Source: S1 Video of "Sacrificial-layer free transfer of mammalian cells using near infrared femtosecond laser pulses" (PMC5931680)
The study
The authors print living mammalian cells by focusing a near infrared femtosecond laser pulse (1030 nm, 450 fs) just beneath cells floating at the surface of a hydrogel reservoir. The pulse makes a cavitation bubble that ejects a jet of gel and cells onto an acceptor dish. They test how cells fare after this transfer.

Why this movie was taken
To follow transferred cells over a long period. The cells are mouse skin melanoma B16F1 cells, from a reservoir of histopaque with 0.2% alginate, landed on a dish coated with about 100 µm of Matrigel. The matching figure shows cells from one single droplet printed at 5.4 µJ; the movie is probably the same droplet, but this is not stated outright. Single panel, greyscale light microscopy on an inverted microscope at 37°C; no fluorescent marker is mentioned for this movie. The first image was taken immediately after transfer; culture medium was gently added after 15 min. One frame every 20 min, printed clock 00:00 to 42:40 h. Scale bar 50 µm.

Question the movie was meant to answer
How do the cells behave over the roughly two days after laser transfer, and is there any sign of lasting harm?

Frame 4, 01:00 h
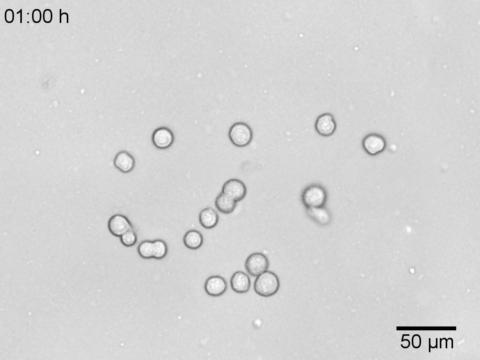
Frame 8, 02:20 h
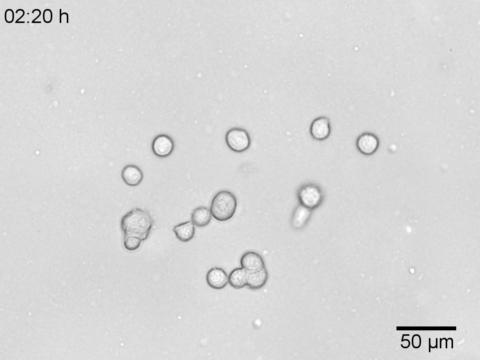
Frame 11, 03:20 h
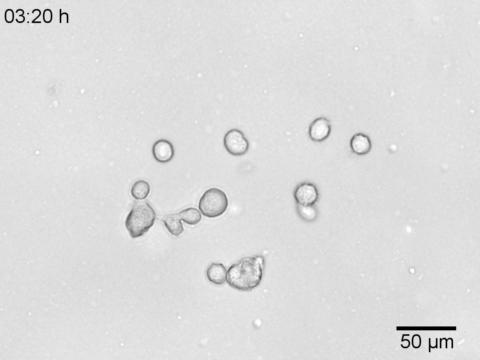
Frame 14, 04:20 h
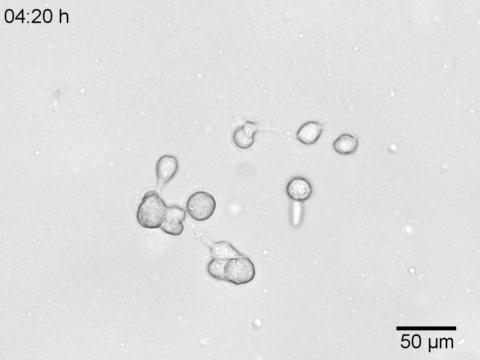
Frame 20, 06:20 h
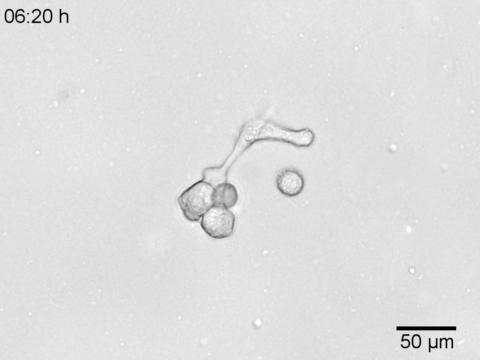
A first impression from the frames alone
Long-range and largely unrecovered pull on the matrix. Seen: one particle well over 100 µm from the aggregate centre is drawn in about 27 µm (01:00-11:20), returns only about 6 µm by 22:00 while the spheroid is compact and has no visible processes, is drawn in about 36 µm more (25:40-35:20), then returns about 11 µm by the end. Between 31:40 and 36:00 the aggregate body and particle move toward each other, which whole-field drift cannot do. Inference: the gel is pulled over a distance of several cell diameters and most of the displacement does not spring back, suggesting plastic remodelling of soft Matrigel (perhaps with residual alginate). The aggregate may leave a lasting densified or aligned zone around itself. One particle cannot map this.

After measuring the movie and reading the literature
Specks far from printed melanoma cells drawn inward
In one printed droplet, six of seven clearly tracked specks about 150–220 µm from the gathering melanoma cells were drawn 11–19 µm inward in about six hours and only partly returned, so the soft surface layer is probably being pulled in, though nothing in the movie tests whether the change is permanent.

What cannot be decided comes first. The movie has no step that releases the cells' pull, so whether the gel is permanently deformed is untested. There is no matrix stain, so a dense zone around the aggregate is untested. There is one droplet and no control dish.

The reader's description of the particle is right. It is drawn in 26.9 µm by 11.3 h, returns about 7 µm by 23 h, is drawn in 36 µm more by 35.3 h and returns 11 µm by the end.

It is not alone. I picked specks automatically at 1.7 h and followed them to 7.3 h. Of seven that lay more than 150 µm away and were found in every frame, six moved 11–19 µm inward and one blurred blob stayed put. Those on the left moved right and the one followed longest at upper right moved left. Static dots, which probably belong to the dish, did not move. Drift is excluded. Random background seeds sometimes give false inward tracks (9 of 98, against 6 of 98 outward), so weak tracks were set aside.

The return is partial and uneven. Four specks kept 77, 72, 53 and 59% of their first displacement. The upper-right one turned back at 8.7 h, five or more hours before the others, so the layer did not relax as one sheet. At 22 h the aggregate is compact, but that does not show it is free of tension. Plastic flow is slightly favoured over sustained tension, largely because Matrigel behaves that way elsewhere.

The second pull is one-sided. Two of four specks, both at upper left, moved 35 and 23 µm; the upper-right and lower-right ones moved 1–3 µm. It accompanies a broad lobe growing from the left of the aggregate. The reader's particle therefore shows the strongest case, not the average.

The simplest account is that the cells contract the soft layer under them, which may be Matrigel or may include alginate carried with the droplet. Whether early clustering is partly cells riding on that layer is doubtful: three of five isolated round cells moved 10–14 µm inward, but two moved only 3–4 µm.

The source paper reports clustering as migration and nothing on gel movement; all four figures were opened and only Fig 4 shows this experiment. Endothelial cells on Matrigel are known to draw in beads, with limited recovery after lysis. What remains new is the printed melanoma case and its second, one-sided pull, in one droplet.

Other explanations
1. Stage drift or whole-gel sliding. Against: opposite directions on the two sides, and fixed dots. About 2%.

2. Surface debris sliding on its own. For: the reader's particle is not visible in frame 1 and is sharpest when loose debris is in focus; one of seven specks stays put. Against: 6 of 7 move inward together; early correlations 0.92–1.00 among the three pairs tested. About 7%.

3. Sustained tension in a mainly elastic layer, instead of plastic flow. For: no unloading was done, and a compact aggregate can still contract. Against: Matrigel recoils little after lysis in another system. About 35–40% as the main reason for non-recovery.

4. Gel swelling, settling or degradation, or shrinkage of alginate/histopaque film. For: motion begins soon after medium was added. Against: it reverses and restarts on one side. About 6% as driver; which material moves is open.

5. Focus change at about 14–17 h, with debris crossing, just when the left specks begin to return. It can blur positions then, but cannot make 10–35 µm sideways shifts in other periods.

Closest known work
NEAREST, opened: PMC6327038. Endothelial cells on Matrigel pull in embedded microspheres over 8 h; after lysis, limited elastic recovery, which the authors call permanent. Same: Matrigel surface, markers pulled in as cells gather, incomplete return. Differs: many beads and a true unloading test; no melanoma, no laser printing. Left as new here: only the melanoma/printed-droplet case and a second, one-sided pull a day later, each n = 1 droplet.

Others opened:
- PMC6834294: A431, endothelial and other cells plastically creep and tear the cell–Matrigel layer; confluent patterning.
- PMC7192581: spheroids in collagen pull far-field markers in bright field; relaxing twitches of about 20 min, much faster than the day-long cycle here.
- PMC5635002: residual strain in collagen after cytochalasin D.
- PMC5338862: melanoma cells coalesce in Matrigel through contracting cell bridges; no gel pull in the passages read.

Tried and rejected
- My first report said four of four specks moved inward; those were hand-seeded. Automatic picking gives 6 of 7, with one stationary blob.
- It gave 65–80% retention from the three left specks; with the upper-right one included, and from peak to lowest point, it is 53–77%.
- It said round cells moved 12–27 px inward; that was total path and left out a slower cell. Corrected above.
- White dots as camera dirt: rejected, since frame-1 dots share one offset. Only 5 of 11 match, and a blind vote with all weak dots gave a false peak elsewhere; whole-frame correlation gave only a weak peak at (9, −2) px.
- Tracks T365, T340, T237, R350 and 'Lower': low signal or captured by the aggregate or its halo; not used. T340 reads as net outward.
- Automatic aggregate centroid is unreliable at 14–16 h, so a fixed centre was used.

